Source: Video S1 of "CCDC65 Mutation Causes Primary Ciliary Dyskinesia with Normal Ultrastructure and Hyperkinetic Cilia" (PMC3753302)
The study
The authors examine an 18-year-old man with clinical features of primary ciliary dyskinesia (PCD), an inherited disorder of motile cilia. He is homozygous for a two-base deletion in CCDC65, the human orthologue of the Chlamydomonas nexin-dynein regulatory complex protein DRC2. They study cilia in his nasal cells and in cultured human airway cells in which CCDC65 is silenced.

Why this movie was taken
It records living nasal epithelial cells from this subject, played at normal speed; a companion movie is at reduced speed. According to the methods, cells were brushed from the nose, suspended in culture medium and filmed within 10 minutes at room temperature, by phase contrast on an inverted microscope at 400x, at 120 frames per second for 3 s per sequence. There is no stain or fluorescent marker; grey levels are phase contrast. Single panel with a black border, and no control in the same movie. No clock or scale bar is visible in the frames seen, and the real time between file frames is not stated; some file frames are duplicates.

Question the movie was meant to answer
Do the cilia on these cells move, and if so, what is their beat like?

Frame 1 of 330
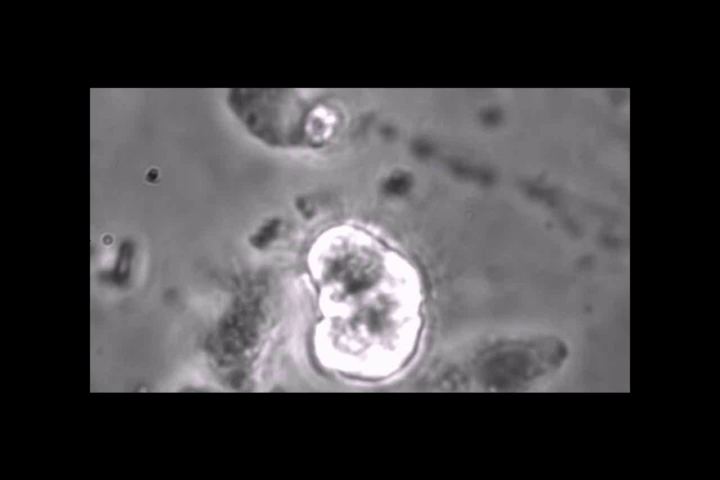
These are nasal epithelial cells brushed from the patient, and the structures of interest are the motile cilia on their apical surfaces. In healthy airway, each multiciliated cell carries hundreds of cilia that beat together to move mucus. Inside each cilium, dynein arms powered by ATP slide neighbouring microtubule doublets past one another. The nexin-dynein regulatory complex links those doublets, helping to restrain sliding so that it becomes bending, and regulating the dyneins. From work in Chlamydomonas, CCDC65/DRC2 belongs to this complex, so its loss could leave motors that still run but are poorly controlled, giving a stiff or shallow beat rather than necessarily stopping it. The movie asks which of these living cilia show.

At the start, a compact cluster of probably two or three cells has rounded up into bulging lobes, as cells often do once brushing frees them from their neighbours; its thickness makes it very bright in phase contrast. A faint, hair-like fringe along its upper and outer margin is probably cilia, so the cells seem able to build them. Flatter, granular cells and mucus or cell fragments lie around it. A single frame cannot show whether the fringe beats; that needs comparison with later frames.

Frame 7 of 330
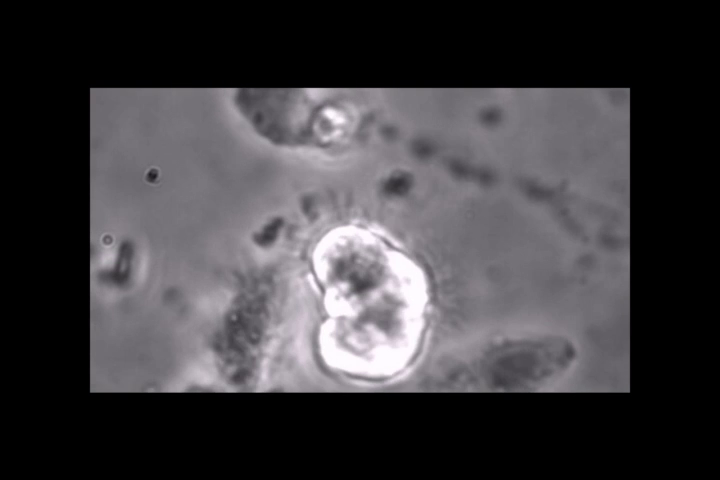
The patient's cells do assemble cilia: along the upper and outer margins of the rounded cluster, the faint fringe now resolves into many thin, fairly straight projections. The granular cell beside it also carries what looks like a ciliary brush at its upper end.

After a brief still stretch of repeated frames, the small debris clump at the cluster's upper ciliary tips is pulled apart and drawn toward the larger dark clump. By this frame it has re-formed among upright hairs. It travels further than the cells do, so cilia tugging on it are the likeliest cause, and the dyneins are probably still generating power.

The cluster also shifts slightly one way and then further the other, and its neighbours move with it, including a cell lying apart from it. Ciliary force rocking a loosely attached raft, fluid flow or a stage nudge could each do this. The dark spots that stay still do not exclude a nudge, because they may be dust in the optics.

No hair has yet been followed through a stroke. Their straightness could fit the stiff bending expected without DRC2, but resting cilia, or healthy ones caught upright, also look straight.

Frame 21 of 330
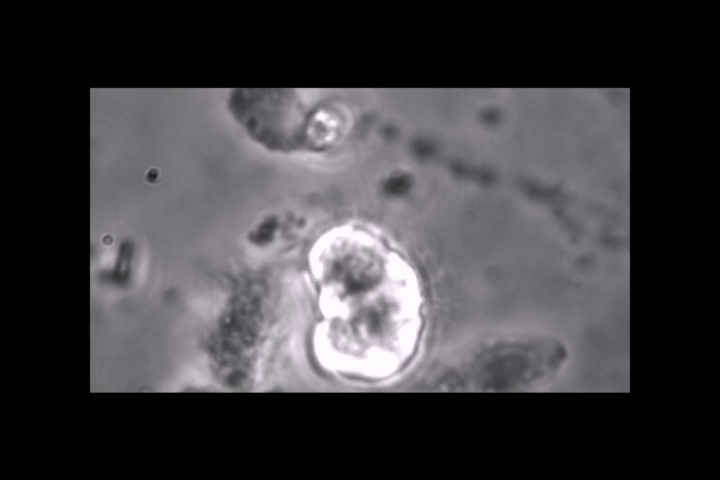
The cilia now look motile, because debris at their tips moves independently of the cell bodies. A small clump above the rounded cluster, first compact among upright cilia, is drawn quickly toward the larger dark clump, swings outward once more and is back near the larger clump by this frame. The fringe beside it changes too: hairs stand upright at moments when the clump is outward, and flatten into a low, slanted or blurred band at moments when it is drawn in, as expected if those cilia lean over and recover. Dynein is therefore probably still sliding doublets in these patient cells.

The cluster rocks by about 3% of its length and returns, which makes steady flow a poor explanation. The larger clump moves as far but out of step with it, so a vibrating stage, which would carry everything together, cannot be the whole cause. A shared sideways sway of the cells could still include some stage movement.

The true number of swings may be greater. In the slowed companion film of these same cells, about seven further images fall between two successive ones here, enough for a whole stroke to be skipped. Stroke stiffness and depth therefore cannot be judged from this interval.

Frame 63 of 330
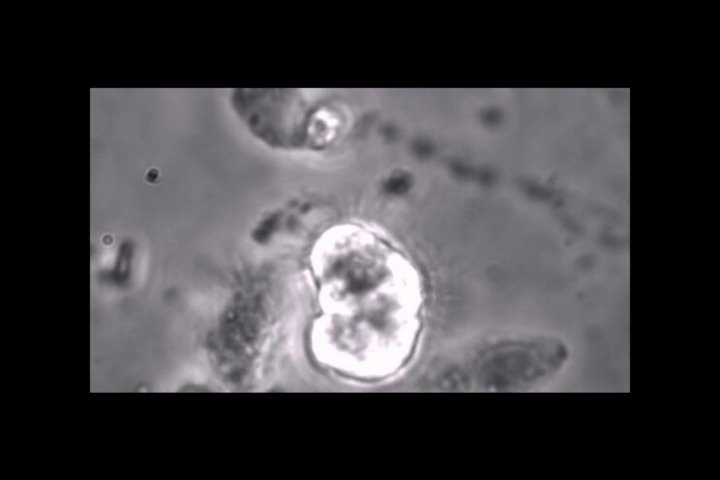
The cilia keep working but move their load back and forth rather than carrying it away. The debris clump near the tips of the rounded cluster's upper cilia swings outward, spends several images close to the larger clump, swings outward again, falls back and ends part of the way out. Its two small pieces also shift relative to the larger clump, so more than stage movement is involved. Dynein is therefore probably still driving reciprocal bending, with little net transport. That could reflect a shallow or poorly coordinated stroke without DRC2, but debris tethered by mucus or stuck to the tips would behave the same way, even on healthy cilia.

The cluster rocks throughout without travelling, and the larger clump moves out of step with it, as if each is pushed by its own patch of cilia. Slight changes in the cluster's internal pattern suggest it also tilts, although a small focus change could do this.

The margins differ. Straight hairs stand out on the outer margin and on the granular neighbour, which suits a stiff beat. On the upper margin, beside the debris, the hairs are not always straight: by this frame a dark, arched streak runs from the debris toward the cell, probably cilia caught leaning over. Stiffness is therefore not the same everywhere, or not shown by every phase of the stroke. Images this far apart still cannot reveal beat frequency.

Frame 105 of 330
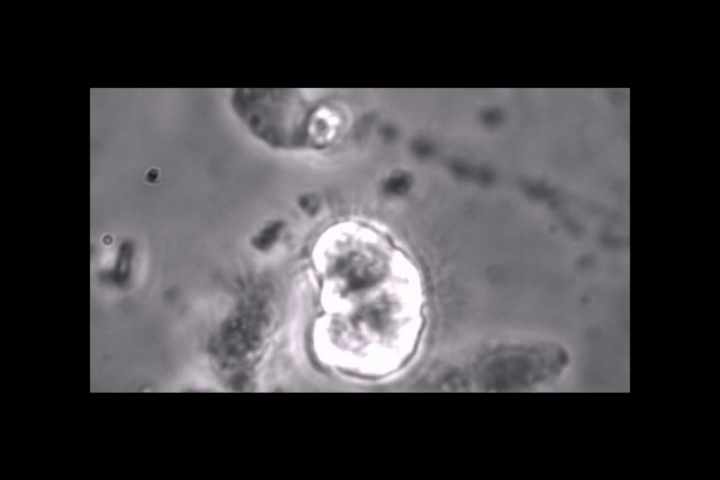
The cilia are still pushing their load to and fro without carrying it off. The small debris clump at the tips of the rounded cluster's upper cilia swings outward and back toward the larger clump at least three times, and is outward again in this frame, having moved by roughly a tenth of the cluster's length on the larger swings. The cluster itself rocks by up to about 4% of its length and the larger clump by a similar distance, but out of step with each other. Stage vibration therefore explains the motion poorly, and dynein-driven bending in these patient cells becomes more likely.

The debris is usually compact when outward and usually breaks into smaller spots when drawn back. Elastic mucus probably ties the pieces together, although turning or tilting out of focus could contribute. Such a tether could also account for the lack of transport, so that lack is weak evidence of a DRC2-related defect.

The upper-margin cilia beside the debris alternate between distinct upright hairs and a low, arched streak leaning toward it. These cilia are probably bending as well as tilting. By contrast, the granular neighbour's brush keeps nearly the same direction, varying by about 20 degrees over the movie, which suits a stiff, shallow stroke there. One full beat still cannot be followed in these widely spaced images.

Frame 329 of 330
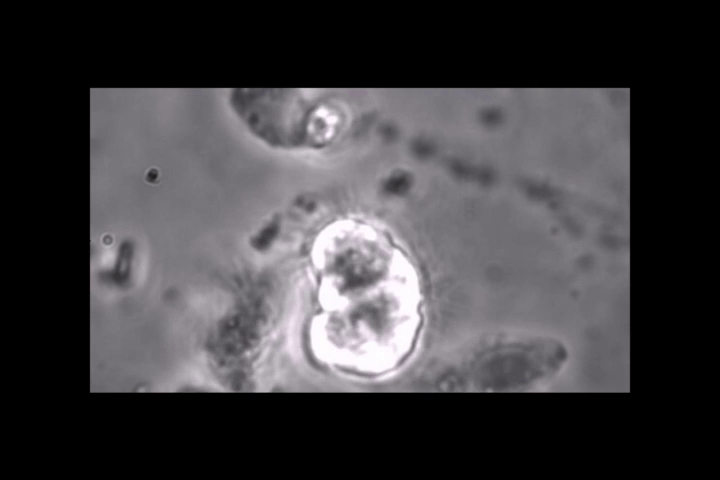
The same few seconds of beating have now been shown again, so this last frame is not a later state of the cells. The file replays its recording about every 122 to 124 frames, and this frame falls in the third showing, at a moment that lies between frames 83 and 85 of the first. The debris still beside the cluster therefore says nothing about transport over a longer time. It only repeats that cilia failed to carry the load away during a recording of about 60 separate images.

At this moment the small clump is outward among the tips of the cluster's upper cilia, split into two spots, with fine hairs visible on the upper and outer margins. Between the last frame and this one, the cells and debris go on rocking and swinging through each replay, including the cluster and its neighbours shifting sideways together. No new kind of motion or lasting change appears.

In other people with defects of the nexin-dynein regulatory complex, through DRC1, cilia beat stiffly or with reduced amplitude, and often more slowly than in controls (PMC10224902, PMC13177200). Poor transport here could fit such a weak stroke, but tethering by mucus remains possible, and these images are too widely spaced to show frequency or stroke shape.

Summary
Airway cilia bend when ATP-powered dyneins slide microtubule doublets past one another. The nexin-dynein regulatory complex, which includes CCDC65/DRC2, helps turn sliding into controlled bending. Times are file frames. The file shows one recording of about 60 distinct images nearly three times over, restarting about every 122 to 124 frames, so frame 329 returns to a moment between frames 83 and 85.

At frame 1 the patient's brushed cells include a rounded cluster with a faint fringe. By frame 7 that fringe resolves into fine cilia, so these cells can build them. From frame 5 onward, debris near the upper ciliary tips swings between the upright hairs and a larger clump, further than the cells move, and does so repeatedly through frame 105. The cluster rocks throughout, out of step with the larger clump. Beside the debris, cilia alternate between upright hairs and a low, arched band, while the granular neighbour's brush varies by only about 20 degrees. Dynein is therefore very probably still driving bending. The load is not carried off during the recording, which mucus tethering could explain as well as an ineffective stroke.

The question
The cilia move. In this movie, debris and fringe change independently of the cells, but each image skips about seven of those in the slowed companion film, so rates seen here are misleading. The companion shows the same cells beating. Upper cilia lean over, arch and recover every 5 to 6 images, and the debris swings with the same period. The rounded cluster rocks every 7 to 8. Cilia on its outer margin stay nearly straight and change about every 12 to 13. If the stated 120 images per second applies there, these are about 22, 15 to 17 and 10 cycles per second. The fastest exceeds one reported control range of 7 to 19 (PMC10224902), so the frame rate needs confirming. The patches thus beat at different rates, with a small sweep on the granular neighbour and nearly straight cilia on the outer margin, compatible with the dyskinetic motion named in the companion's caption. Bending beside the debris shows that stiffness is not uniform. Control cultured tracheal cells, shown in another film, sweep wider arcs with curved cilia, judged by eye, but they differ in source and magnification. The movie alone cannot link any abnormality to CCDC65 loss.

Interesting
1. Debris stays beside the cluster while swinging in time with nearby cilia. Elastic mucus probably tethers it; moderate confidence. Washing or a mucolytic, then tracking added beads in patient and control samples over minutes, would separate tethering from poor propulsion.

2. Neighbouring cells sway sideways together, yet the large debris clump moves independently of the cluster. Ciliary force on a mucus-linked raft could explain both, with some stage motion added; moderate confidence that stage motion is not the whole cause. Track beads fixed to the coverslip, and test whether a dynein inhibitor such as ciliobrevin, or ATP depletion, stops the sway.

3. Two faces of one cluster appear to beat at about twofold different rates. They may belong to different cells, with debris load, injury or detachment altering one of them, or loss of the regulatory complex may make dynein control uneven; cause uncertain. Mapping cell borders with ZO-1 and cilia with acetylated tubulin, then comparing the spread of rates within and between cells in patient and control brushings, would tell these apart.

